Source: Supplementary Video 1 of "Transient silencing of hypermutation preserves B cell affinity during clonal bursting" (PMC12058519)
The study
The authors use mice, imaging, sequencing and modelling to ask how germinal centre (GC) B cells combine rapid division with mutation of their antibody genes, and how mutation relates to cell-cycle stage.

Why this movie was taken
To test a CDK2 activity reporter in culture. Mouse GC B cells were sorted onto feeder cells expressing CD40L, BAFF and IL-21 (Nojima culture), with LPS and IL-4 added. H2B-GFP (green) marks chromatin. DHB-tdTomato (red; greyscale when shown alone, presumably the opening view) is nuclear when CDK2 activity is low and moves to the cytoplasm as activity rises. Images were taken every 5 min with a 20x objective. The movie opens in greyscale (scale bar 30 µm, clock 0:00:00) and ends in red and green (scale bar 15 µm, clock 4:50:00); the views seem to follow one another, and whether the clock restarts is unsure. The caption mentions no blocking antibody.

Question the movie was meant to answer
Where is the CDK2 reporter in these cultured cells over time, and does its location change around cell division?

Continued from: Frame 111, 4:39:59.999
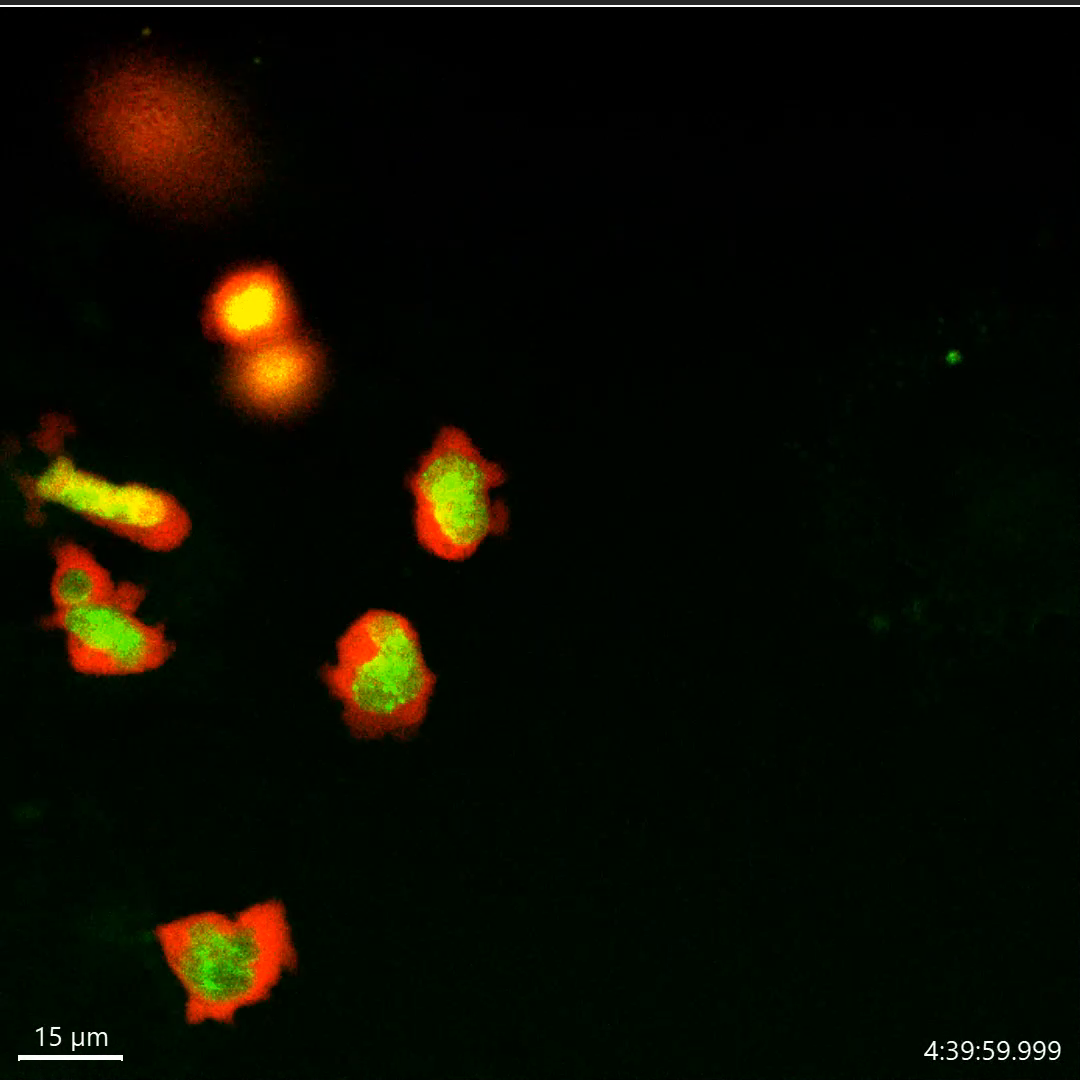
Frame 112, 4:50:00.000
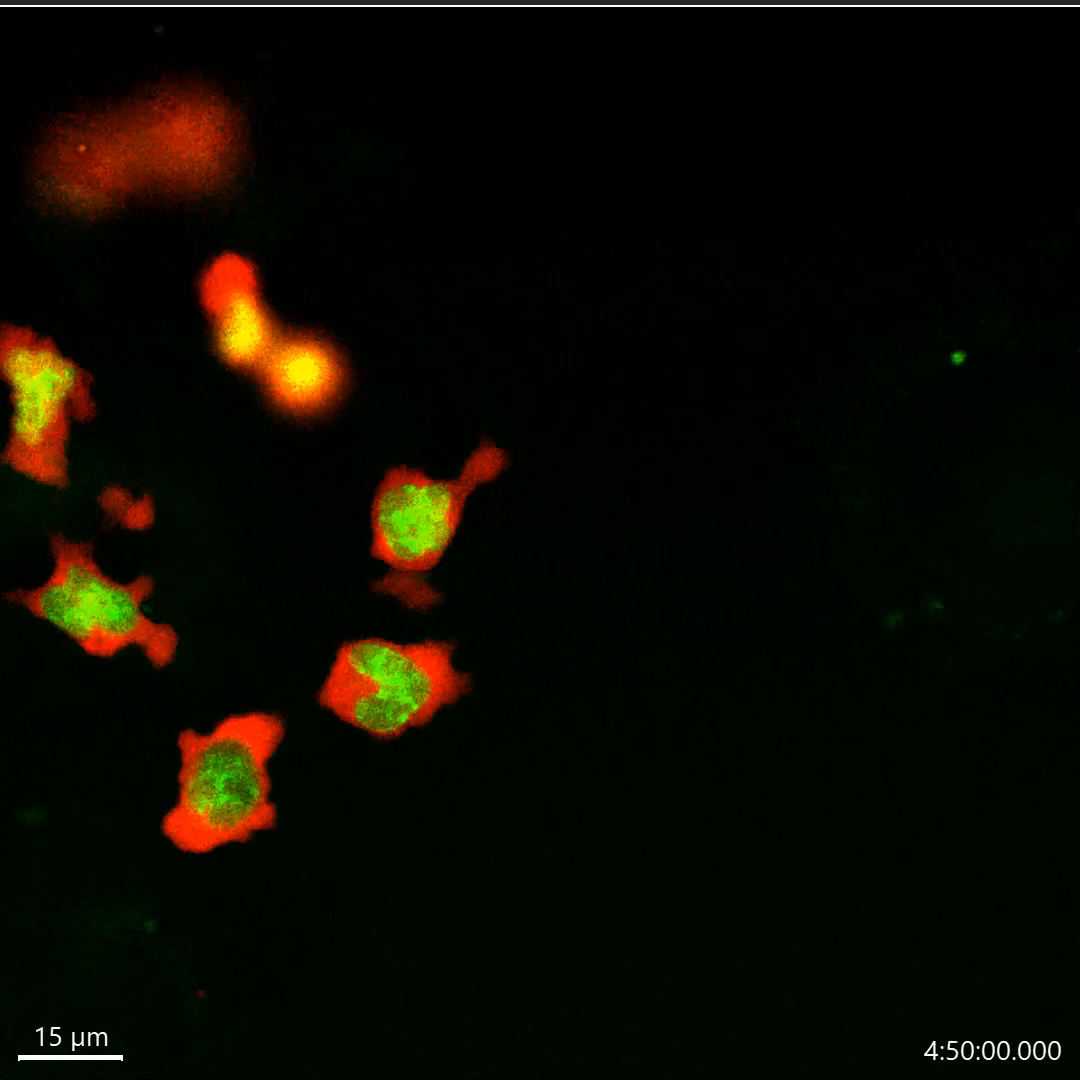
The central daughters, whose birth was seen, now differ in how far they have reactivated CDK2 about 70 minutes after cytokinesis. The lower one's nucleus folds into a deep kidney shape whose lobes hold only about a fifth of the cytoplasmic DHB-tdTomato level, while the upper one's rounded nucleus still holds about three quarters, little changed from 4:40. The lower cell fits the one to two hours seen in the first view; its sister may lag, although thickness and focus also affect these ratios.

The edge sister's round chromatin body is gone and its nucleus is a single oval, so a soft lobe pulled back from the protrusion is more likely than a micronucleus. Its nucleus remains reporter-poor, at about a third of its cytoplasm, while its partner, which has crawled about 18 µm, still holds more reporter over its chromatin than in its cytoplasm nearly two hours after birth. Sisters can therefore probably differ in when they recommit.

One of the newest daughters begins to elongate after about 40 minutes, pushing out a chromatin-free protrusion; both keep reporter centred on chromatin, consistent with low CDK2. A blurred cell above them becomes two-lobed and may be dividing, but is too far out of focus to judge. The lower crawler advances about 25 µm with reporter excluded, so high CDK2 is compatible with fast migration.

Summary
Feeder signals plus LPS and IL-4 keep these germinal centre B cells cycling without synchrony. In interphase, CDK2 activity drives DHB-tdTomato out of the nucleus. At mitosis, Cdk1 probably rounds the cell and opens the nuclear envelope, so reporter mixes throughout. After division, reporter often overlaps or fills the re-forming nuclei, then leaves again as CDK2 presumably rises.

In the first view, divisions appear by 2:45, 4:02, 6:03, 6:36, 11:00 and 11:55, with a burst at 12:50–15:13. Exclusion is lost in about 11 minutes and usually returns about one to two hours after birth. From 15:13 to 18:10 no division is evident, and cells reversibly round and spread.

In the two-marker view, whose clock may restart, one cell excludes reporter at 3:00–3:10, condenses its chromatin by 3:20, gathers it by 3:30 and is dividing at 3:40. Its daughters hold intermediate reporter by 4:10, and both clearly exclude it by 5:00. A second cell is mitotic at 3:50 and has two daughters by 4:20. The movie then closes by replaying this same field from 3:00 to 5:00 with DHB-tdTomato alone, so these cells should not be counted twice.

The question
Reporter is mostly cytoplasmic in interphase cells, fills mitotic cells, overlaps or fills the nucleus in many newborns, and becomes cytoplasmic again within about one to two hours. Its location therefore does change around division. The clearest evidence is exclusion before mitosis and mixing during it (two-marker 3:00–3:40). The reset is supported by one daughter with a reporter-bright, nucleus-sized patch at 13:12–13:45 that later turns dark, and by the probable sister whose nucleus goes from about twice its cytoplasm at 3:40 to about a fifth at 5:00. It is not uniform: the central daughters never show enrichment, and the newest pair is blurred and saturated. Mixing after envelope breakdown cannot report CDK2 activity, and no CDK2 inhibitor is shown.

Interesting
Sisters may recommit at different times. At 4:30–5:00 one probable sister is reporter-poor while its partner keeps nuclear reporter two hours after birth. The central daughters, seen at birth, also differ at 4:50: one nucleus holds about a fifth of the cytoplasmic level, the other about three quarters, which falls to about 40% by 5:00. They could have inherited unequal amounts of p21, cyclin or Myc. Confidence is low to moderate, because shape and focus affect the ratio. Many tracked sister pairs, imaged in 3D, would test this.

Some newborns may skip a full low-CDK2 state. The central daughters look intermediate from about 30 minutes after cytokinesis, while other newborns hold nuclear reporter. Birth with intermediate activity marks cells that go on to divide elsewhere (PMC7880687). Maternal growth drive may set this; confidence is low. Varying CD40L or IL-21 before mitosis, with CDK2 inhibition as a control, would test it.

Rounding is not specific to mitosis. Cells round and re-spread undivided (16:08–17:58), while a high-CDK2 cell crawls about 25 µm in 10 minutes. Adhesion and actomyosin tension may switch independently of the cycle. Confidence is moderate for reversibility, low for mechanism. Myosin inhibition or integrin blocking, alongside H2B-GFP, would test it.

